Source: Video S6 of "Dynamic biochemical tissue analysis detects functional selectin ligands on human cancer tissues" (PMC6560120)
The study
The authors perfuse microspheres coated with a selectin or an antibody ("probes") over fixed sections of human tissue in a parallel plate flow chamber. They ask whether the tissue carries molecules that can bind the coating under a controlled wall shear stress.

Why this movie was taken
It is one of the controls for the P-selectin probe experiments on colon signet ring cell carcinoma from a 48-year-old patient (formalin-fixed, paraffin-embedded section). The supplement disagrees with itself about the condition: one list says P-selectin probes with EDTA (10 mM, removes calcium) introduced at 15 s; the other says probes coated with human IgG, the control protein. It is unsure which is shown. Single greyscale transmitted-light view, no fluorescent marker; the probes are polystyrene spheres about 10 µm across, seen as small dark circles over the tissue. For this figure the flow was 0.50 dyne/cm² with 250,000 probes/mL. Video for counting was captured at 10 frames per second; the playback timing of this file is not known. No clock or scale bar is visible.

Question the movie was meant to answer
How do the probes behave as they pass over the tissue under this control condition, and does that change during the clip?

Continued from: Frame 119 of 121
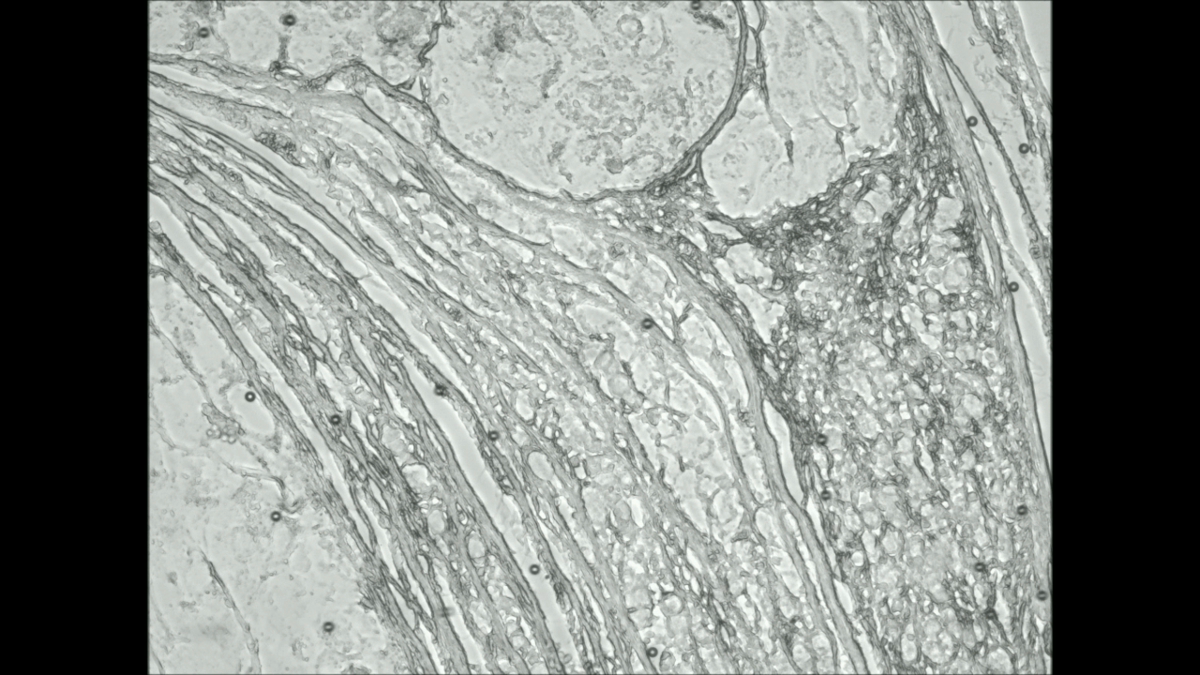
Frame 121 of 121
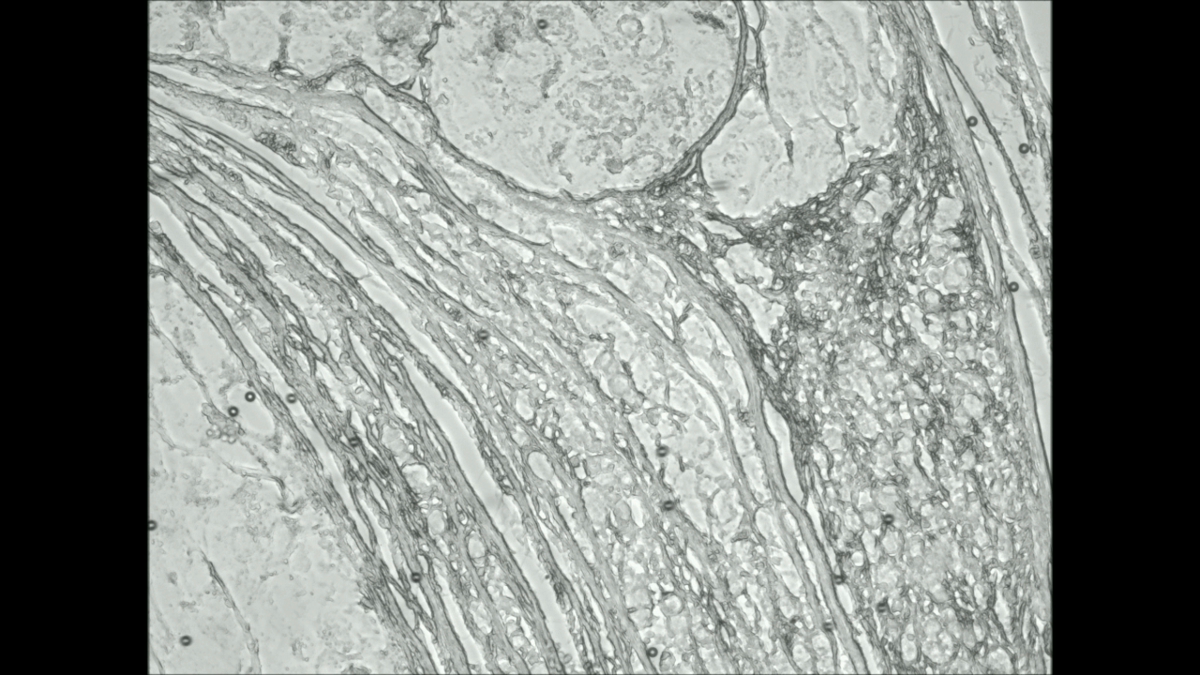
The flow still carries nearly every probe freely over the fixed tissue, but one is slowed. It left the stroma at a little below the common pace, passed close beneath the resting bead beside the left pool, then advanced only about two diameters while its neighbours moved four to six, veering slightly sideways. This is the spot where earlier probes were slowed and deflected and then moved on, so a graze against that bead or the raised material in the pool, or flow disturbed around them, is the likely cause. The clip ends before showing whether it stops.

The other tracked probes cover about twelve to sixteen diameters over two frames. Two crossing from the tumour margin through the fibrous band into stroma are not delayed.

All five resting probes last to the end. Across the clip, passage was mostly free: three probes arrested, for about 62, 38 and 10 frames, and all were released singly. None was caught on the tumour cells or over mucin, and I saw no rolling or synchronous release. That is the behaviour expected of an IgG-coated probe.

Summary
The fixed section is a passive surface: shear flow carries probes over signet-ring tumour, stroma and mucin pools, and adhesion shows as slowing, rolling or arrest. Times are frame numbers because playback timing is unknown.

Probes crossed tumour cells, stroma and pools at the same median pace, within a few percent. Steps fell into two classes, about five and ten probe diameters, a ratio of two shared by probes at all heights, so uneven frame timing and not bonding sets the rhythm. The pace fell by roughly a tenth late in the clip for all probes, probably a small fall in flow.

Five probes rested from frame 1 to 121: one beside the left pool, one in the lower stroma and three along the fibrous border. Three others were caught and released singly: in the lower stroma (frames 2 to 63), at the inflow edge of the fibrous border (9 to 46), and on stroma near the left pool (92 to 101). Several more were only slowed beside raised material in the left pool (around frames 38, 50, 59, 115 and 121). A clump broke off the fibrous border at frame 21 and was swept across the field; as it passed, a loose fold of stroma shifted. A wave of probes crossed the tumour around frames 71–75 without capture.

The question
Largely answered. Under this control condition the probes pass freely, with no rolling and no delay over tumour cells or mucin. Behaviour does not change in any lasting way: arrests are rare, scattered in time and none is on tumour cells.

The clip most likely shows the IgG control. Nothing in it marks EDTA arriving, and companion recordings of the same field supply the contrast. With P-selectin probes, roughly a hundred linger at a time, mostly over the mucin pools. In the other recording about seventy linger, then fall to about thirty from around frame 165, as EDTA release would look. Here only five to seven rest at once. P-selectin disabled before the clip began cannot be excluded by this movie alone, but it would leave the EDTA release unexplained in the other one.

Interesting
First, the five resting probes sit at exactly the same sites in both companion recordings, and remain there after most P-selectin probes have been released. They were therefore carried over from one run to another, and their hold does not need calcium. Confidence is high that they are not informative about this coating, low about whether they lodge or stick nonspecifically. Counting only probes that arrive during a recording would avoid scoring them as adhesion.

Second, stops and slowing cluster where the section has relief: fibres, a loose fold and raised material beside the left pool, where probes also swerve. One arrest lay directly against the fold that shifted when the clump passed. Relief or disturbed flow probably explains these events; confidence is moderate. Mapping arrest sites against section height, with IgG and bare beads, would test it.

Third, in the P-selectin companion the lingering probes favour mucin pools over the packed signet-ring cells, whereas here the pools hold almost none. Known cancer mucins can carry selectin ligands [PMC3923139], so secreted mucin may present much of the ligand. Confidence is moderate, because probes are harder to detect over textured tumour. Staining the same section for mucin and sialylated Lewis antigens would test it.

Touching pairs also turned as they crossed and stayed together (frames 20, 75–89); they are probably aggregated beads, which could bias counts slightly.

